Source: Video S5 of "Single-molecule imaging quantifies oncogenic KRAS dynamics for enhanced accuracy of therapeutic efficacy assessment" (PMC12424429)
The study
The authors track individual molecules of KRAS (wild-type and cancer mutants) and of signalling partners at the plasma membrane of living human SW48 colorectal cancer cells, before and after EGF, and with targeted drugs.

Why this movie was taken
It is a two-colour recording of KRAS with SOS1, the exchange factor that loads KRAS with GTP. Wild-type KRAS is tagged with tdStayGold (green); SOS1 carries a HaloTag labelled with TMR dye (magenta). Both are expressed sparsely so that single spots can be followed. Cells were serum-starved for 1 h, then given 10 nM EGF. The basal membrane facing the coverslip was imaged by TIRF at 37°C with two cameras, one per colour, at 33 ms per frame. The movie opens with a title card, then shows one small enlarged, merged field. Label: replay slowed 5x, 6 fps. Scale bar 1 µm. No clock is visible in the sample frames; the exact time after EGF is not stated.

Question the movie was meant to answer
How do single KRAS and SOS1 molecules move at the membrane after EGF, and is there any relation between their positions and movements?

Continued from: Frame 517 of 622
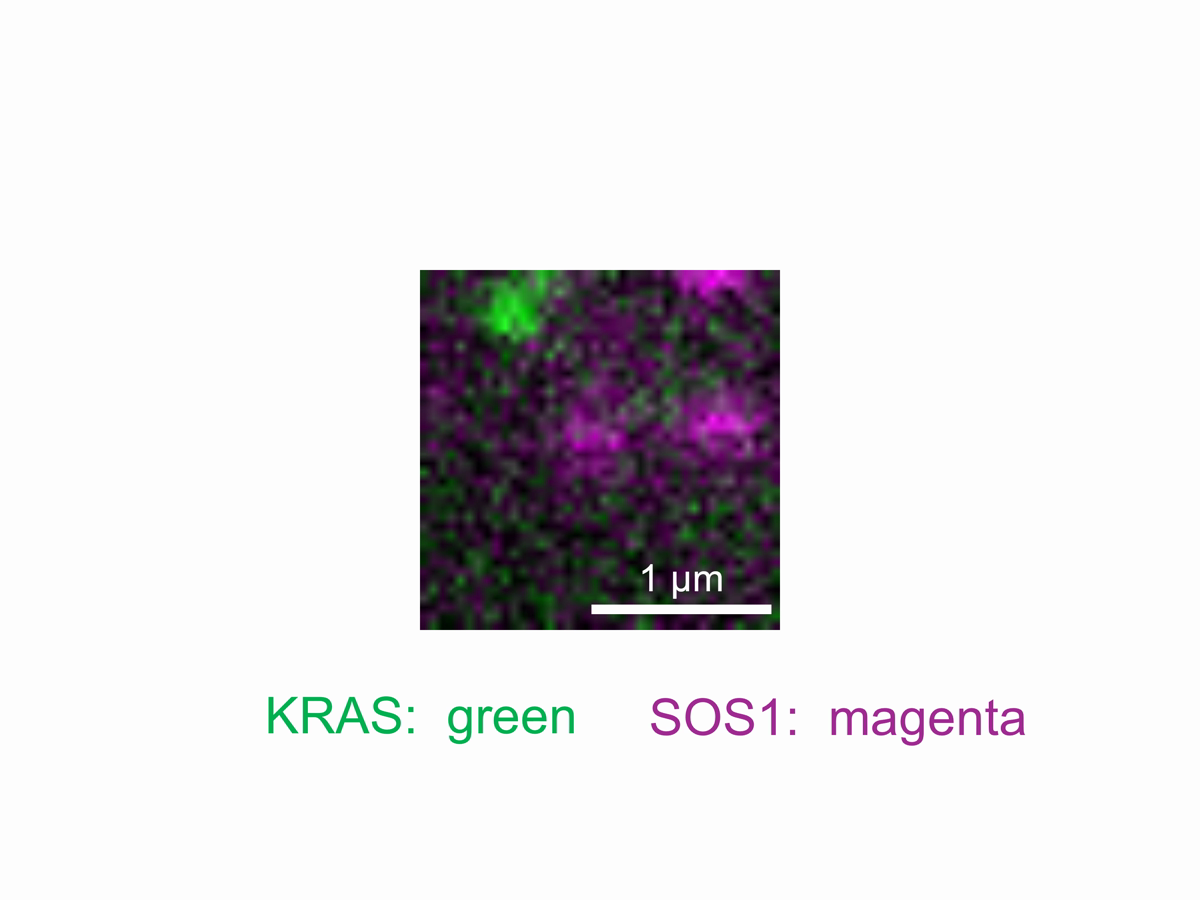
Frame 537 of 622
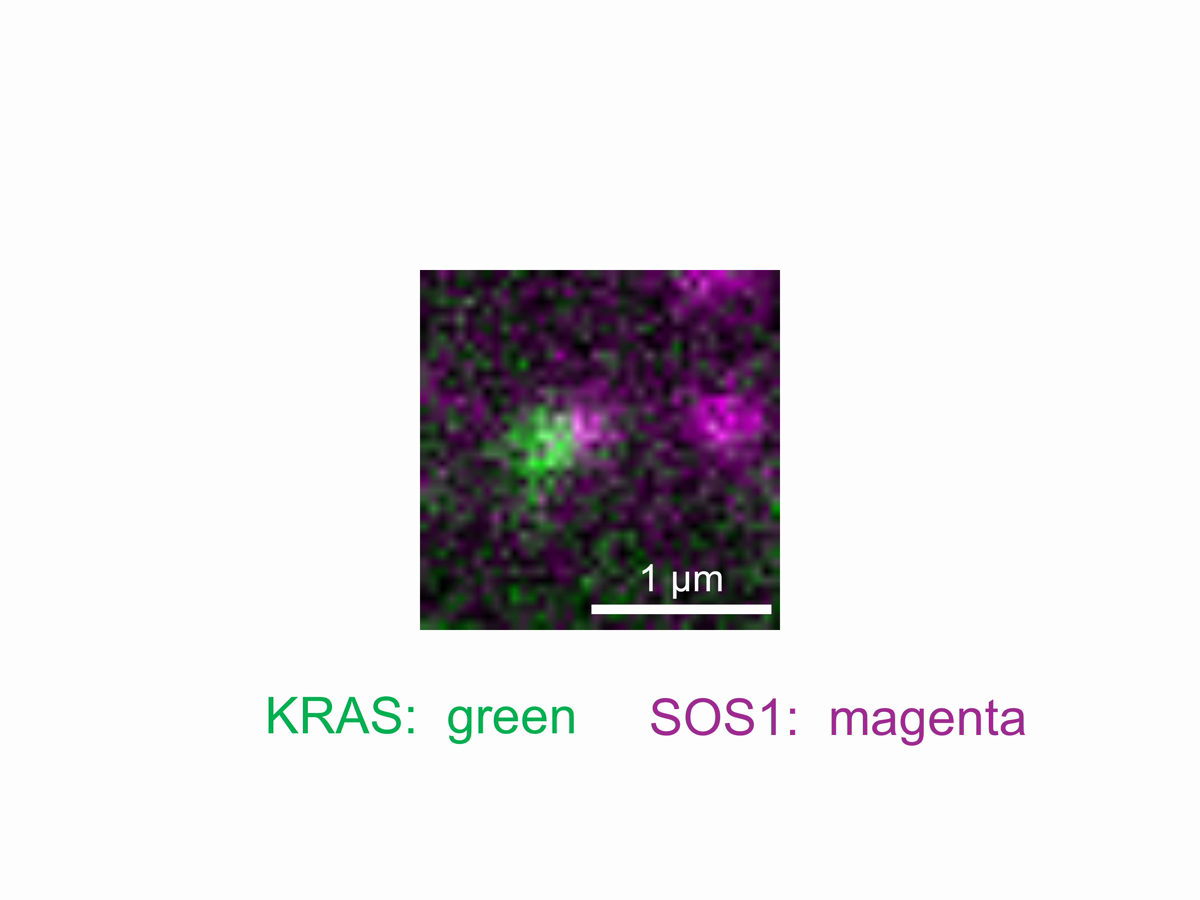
SOS1 has met KRAS again, but binding is not yet shown. Two exposures (about 67 ms) have passed. In the first, a KRAS stayed near the field edge, moving only about 0.1 µm. A KRAS signal then appears beside SOS1, overlapping its edge with centres about 0.2 µm apart. That is too far for direct contact unless KRAS moved during the exposure, as its broad, tailed signal suggests.

A single KRAS would have travelled about 0.8 µm in 33 ms, more than twice the typical step, and this is the second such jump in a row. Different KRAS molecules seen in turn are therefore the likelier reading. A weak KRAS haze lay beside SOS1 while the edge KRAS was still present, which hints at two molecules, though it is near noise. The earlier partner may thus have stayed nearby, moving too fast to image sharply.

SOS1 has again barely moved, so its anchored complex remains a site that diffusing KRAS reaches repeatedly. The second SOS1 also holds its place; the third is dimmer at the edge.

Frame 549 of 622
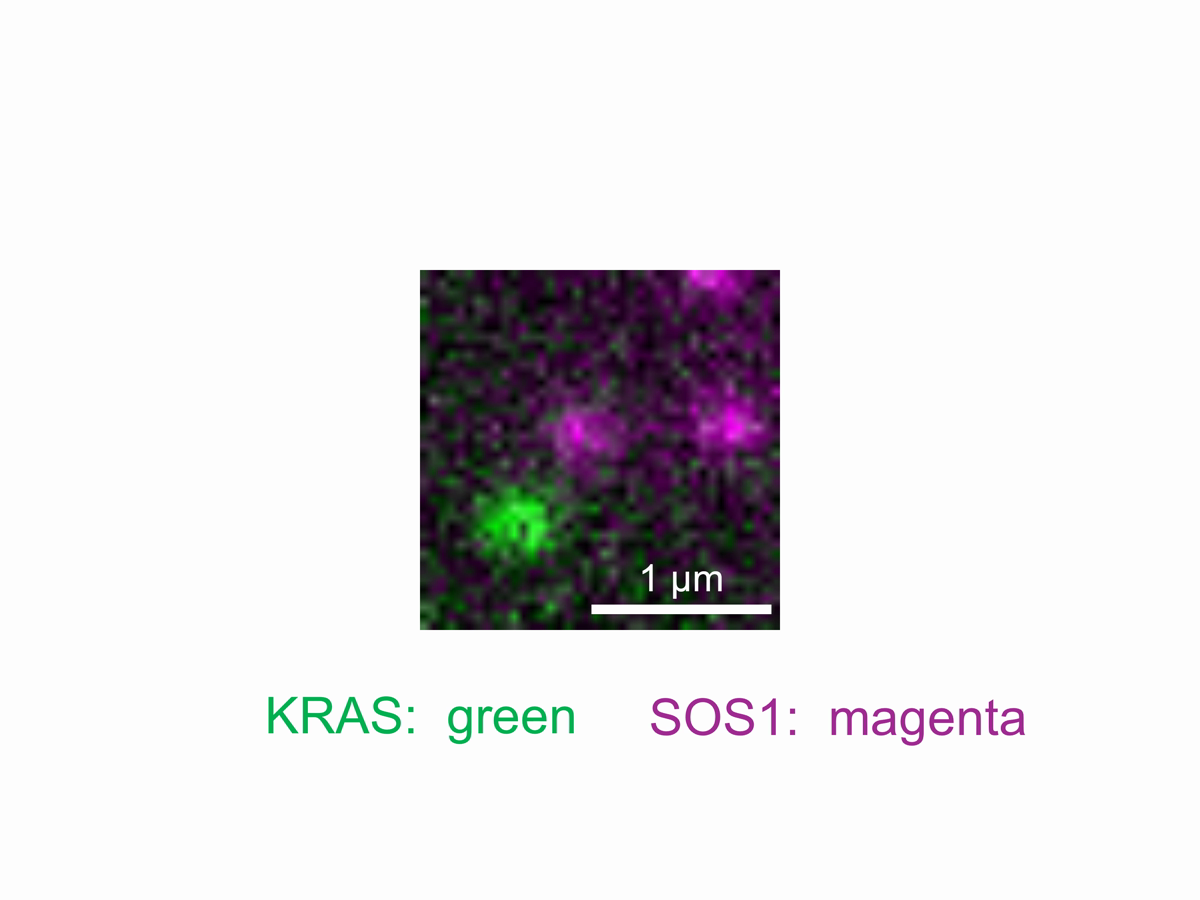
KRAS has left SOS1 again without a lasting hold, so this close approach looks like another chance pass or a very brief contact. One exposure (33 ms) has passed. KRAS now lies about 0.6 µm from SOS1, having moved about 0.45 µm. Free KRAS (about 1 µm²/s) would typically cover about 0.35 µm, so ordinary diffusion explains the departure. KRAS's compact, bright spot suggests little movement during this exposure, but one exposure cannot show that something is holding it.

SOS1 has shifted less than 0.1 µm and has lost its overlapping KRAS signal. Its anchor again does not depend on this KRAS. Only the roughly 0.3 s stay still looks like binding, which suggests that many encounters end without a stable complex, perhaps because orientation, nucleotide state or site occupancy is wrong. The second and third SOS1 molecules remain near their earlier places without visible KRAS.

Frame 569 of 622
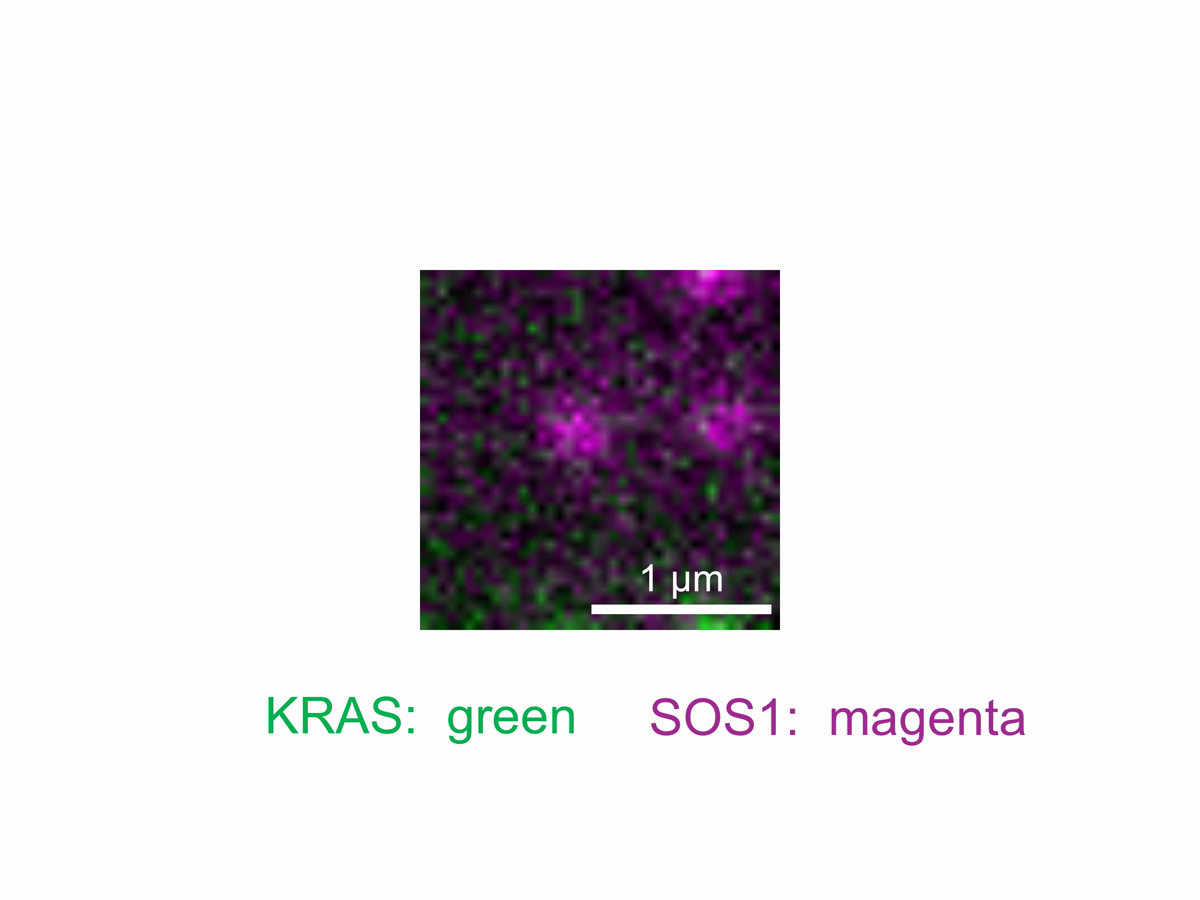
SOS1 stays anchored while the nearby KRAS resumes fast movement and is lost, so nothing held that KRAS for long beside SOS1. Two exposures (about 67 ms) have passed. In the first, KRAS's compact spot has given way to a faint haze farther from SOS1, as expected if it moved during the exposure, although blinking, bleaching or focus could contribute.

The KRAS signal now at the field edge lies about 1.2 µm from the earlier spot, when free KRAS (about 1 µm²/s) would typically cover about 0.5 µm. A weaker edge signal was already present alongside the haze, so this is probably another KRAS. It is about 1.3 µm from SOS1, too far to be bound.

SOS1 has shifted less than 0.1 µm. If it is the same molecule throughout, it has stayed for about 0.9-1 s, outlasting the 0.3 s KRAS stay about threefold, which fits a GRB2-receptor anchor. The second SOS1 is dimmer but still in place, and the third persists.

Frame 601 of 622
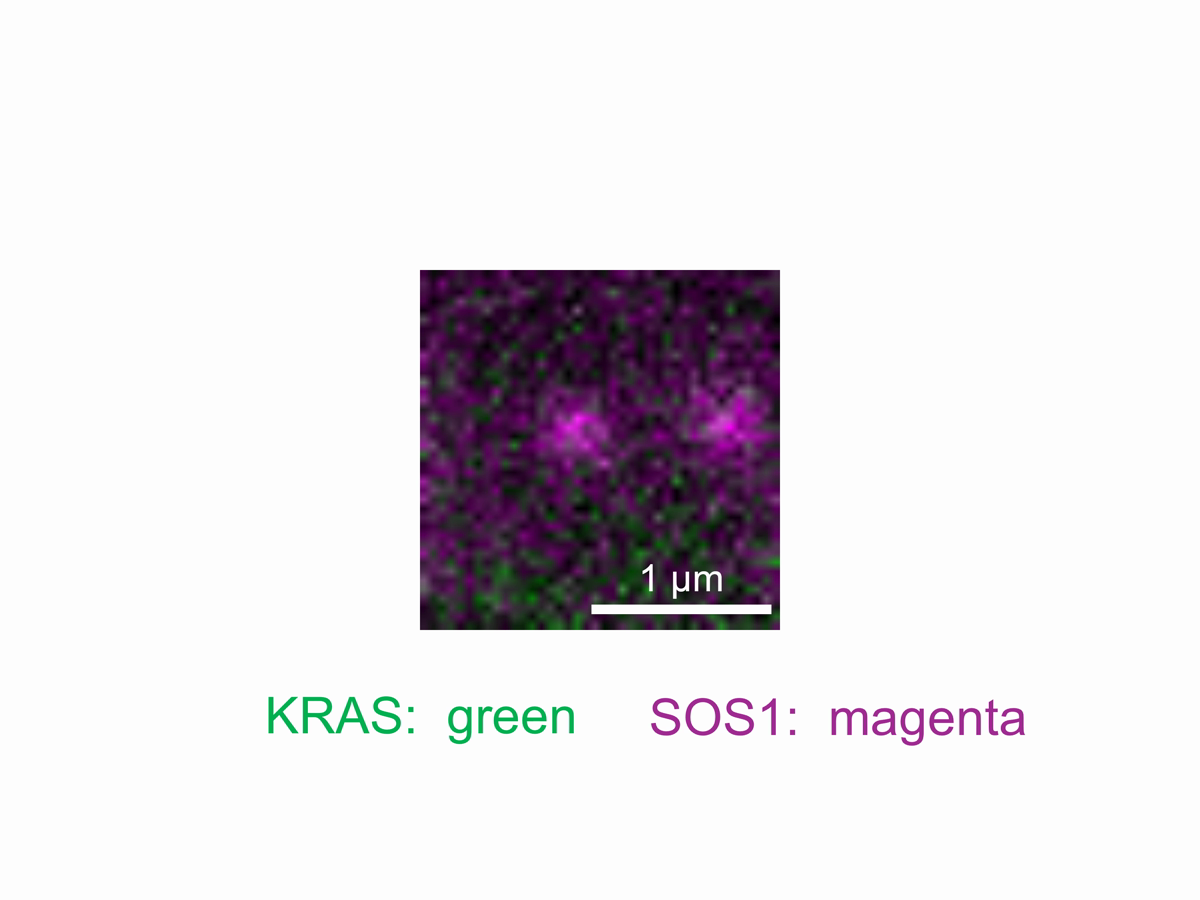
Two SOS1 molecules stay anchored with no KRAS visibly bound, while labelled KRAS passes through and is lost. Three exposures (about 100 ms) have passed. The central SOS1 has shifted less than 0.1 µm and, if it is one molecule, has now stayed about 1 s. Its drift over that time corresponds to only about 0.015 µm²/s, some fifty times slower than free KRAS here. The second SOS1 has brightened again in place, so its earlier dimming was probably TMR flicker or focus rather than detachment. Two neighbours keeping their positions without KRAS again favour anchors such as GRB2-receptor complexes, although unlabelled RAS could contribute.

KRAS at the field edge first brightens and spreads, more than 1 µm from the central SOS1, then fades to a weak haze and is no longer distinct. It probably diffused out of view, but blinking or bleaching would look similar. No capture is visible.

The third SOS1 persists for two of the three exposures, then disappears. Sitting at the edge, it could have detached, bleached or slipped outside, so its loss does not measure a binding lifetime.

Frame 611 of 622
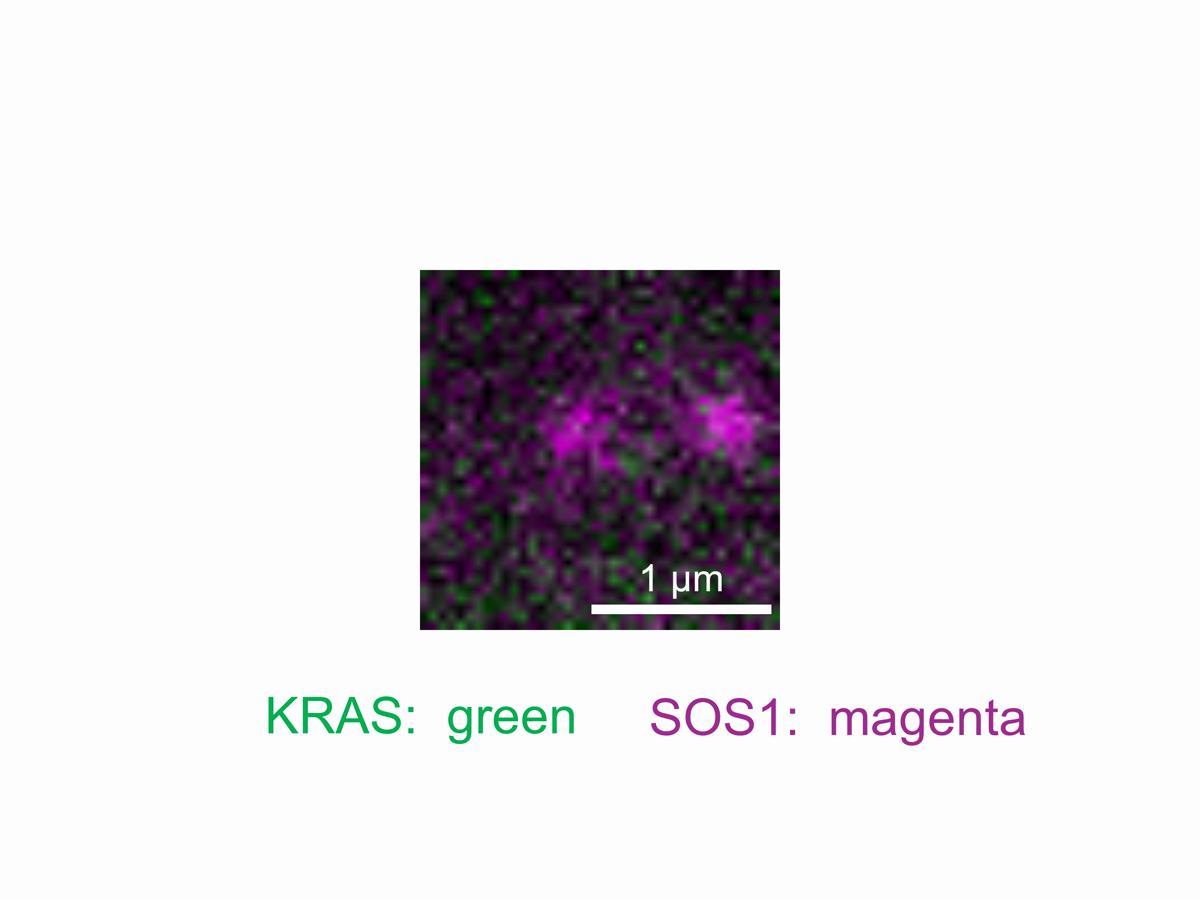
Two SOS1 molecules stay anchored on a patch of membrane that no longer holds any distinct labelled KRAS. One exposure (33 ms) has passed, and each SOS1 has moved less than 0.1 µm. They remain about 0.8 µm apart, so they are two separate attachment sites. The central SOS1 looks dimmer and more ragged while its neighbour is brighter. These changes are within the flicker seen before, so they do not show detachment or clustering.

The last KRAS haze near the field edge has gone, probably by diffusion out of view, bleaching or blinking. The few KRAS-channel specks near the central SOS1 are no stronger than background.

SOS1's continued hold without visible KRAS again fits a GRB2-receptor anchor, although most KRAS in these cells is probably unlabelled, so an empty-looking SOS1 may still be loading RAS or be held by RAS-GTP at its allosteric site.

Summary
After EGF, SOS1 holds onto the inner membrane at slow-moving sites, and KRAS diffuses past them, occasionally staying. SOS1 is probably anchored by GRB2 on activated receptors, which are unlabelled here. From other work, SOS1 replaces KRAS's GDP with GTP, and RAS at its second site can help keep it there.

Times count from frame 189, with each new recorded image taken as one 33 ms exposure (about 10 file frames); the recording lasts about 1.4 s in real time. At first KRAS and SOS1 were about 0.6 µm apart. The SOS1 spots were lost by about 0.17 s, through detachment, bleaching or exit. A new SOS1, probably from the cytosol, was distinct by about 0.3 s. KRAS reached it at 0.46-0.5 s and shared its slow motion for nine exposures, roughly 0.3 s, then moved off between about 0.8 and 0.9 s. Two later approaches, near 1.0 and 1.1 s, were brief. SOS1 stayed to the end, about 1.1 s in all if it is one molecule, beside a second SOS1 that was in place by about 0.8 s.

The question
The movie answers partly. Free KRAS moved in steps of roughly 0.2-0.4 µm per 33 ms, about 0.8 µm²/s, close to the 0.95 µm²/s fast state of KRAS4B in HeLa cells [PMC7060043]. The central SOS1 usually shifted about 0.05 µm per exposure, about 0.015 µm²/s. Their positions and movements were clearly related once: KRAS approached SOS1 (frame 329), settled on it (by 351), stayed within about 0.04 µm of it while the pair drifted only about 0.1 µm (413), and separated (433-465). KRAS's steps shrank about tenfold, to 0.02-0.04 µm for most of the stay. That slowing is better evidence of binding than overlap alone. Frames 507-549 show encounters without a lasting hold.

The movie cannot show whether EGF caused this, whether KRAS gained GTP, which SOS1 site was used, or whether contact was direct. One selected field gives no rates.

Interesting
1. SOS1 arrived before KRAS and outlasted it at least threefold. One anchored SOS1 could therefore serve several RAS molecules, as in reconstituted membranes, where one SOS can activate hundreds but only after tens of seconds of activation delay [PMC11480760]. Here KRAS joined only about 0.2 s after SOS1 appeared, so this stay may not have been productive exchange. I am fairly sure of the order, less sure that it is one molecule. Compare dwell times in SOS1 lacking GRB2 binding or with a blocked allosteric site, correcting for TMR bleaching.

2. KRAS stayed once for about 0.3 s but left within one or two exposures on other approaches. Long stays could be catalysis or an allosteric hold, and short ones failed binding or chance. Confidence is low with so few events. Another KRAS also lingered at the field edge (around frames 351-393) with no labelled SOS1 beside it, so slowing may not need a labelled SOS1. Compare many dwell times with randomly shifted tracks, and test catalytically dead SOS1, inhibitors of the SOS1-KRAS contact and a labelled RAS-GTP sensor.

3. A second SOS1 appeared about 0.8 µm from the SOS1-KRAS pair, and a third later appeared at the edge. This could reflect a receptor-rich patch or local RAS-GTP feedback, but chance is quite possible. Map SOS1 landings against labelled EGF receptors, before and after EGF, with and without allosteric binding.

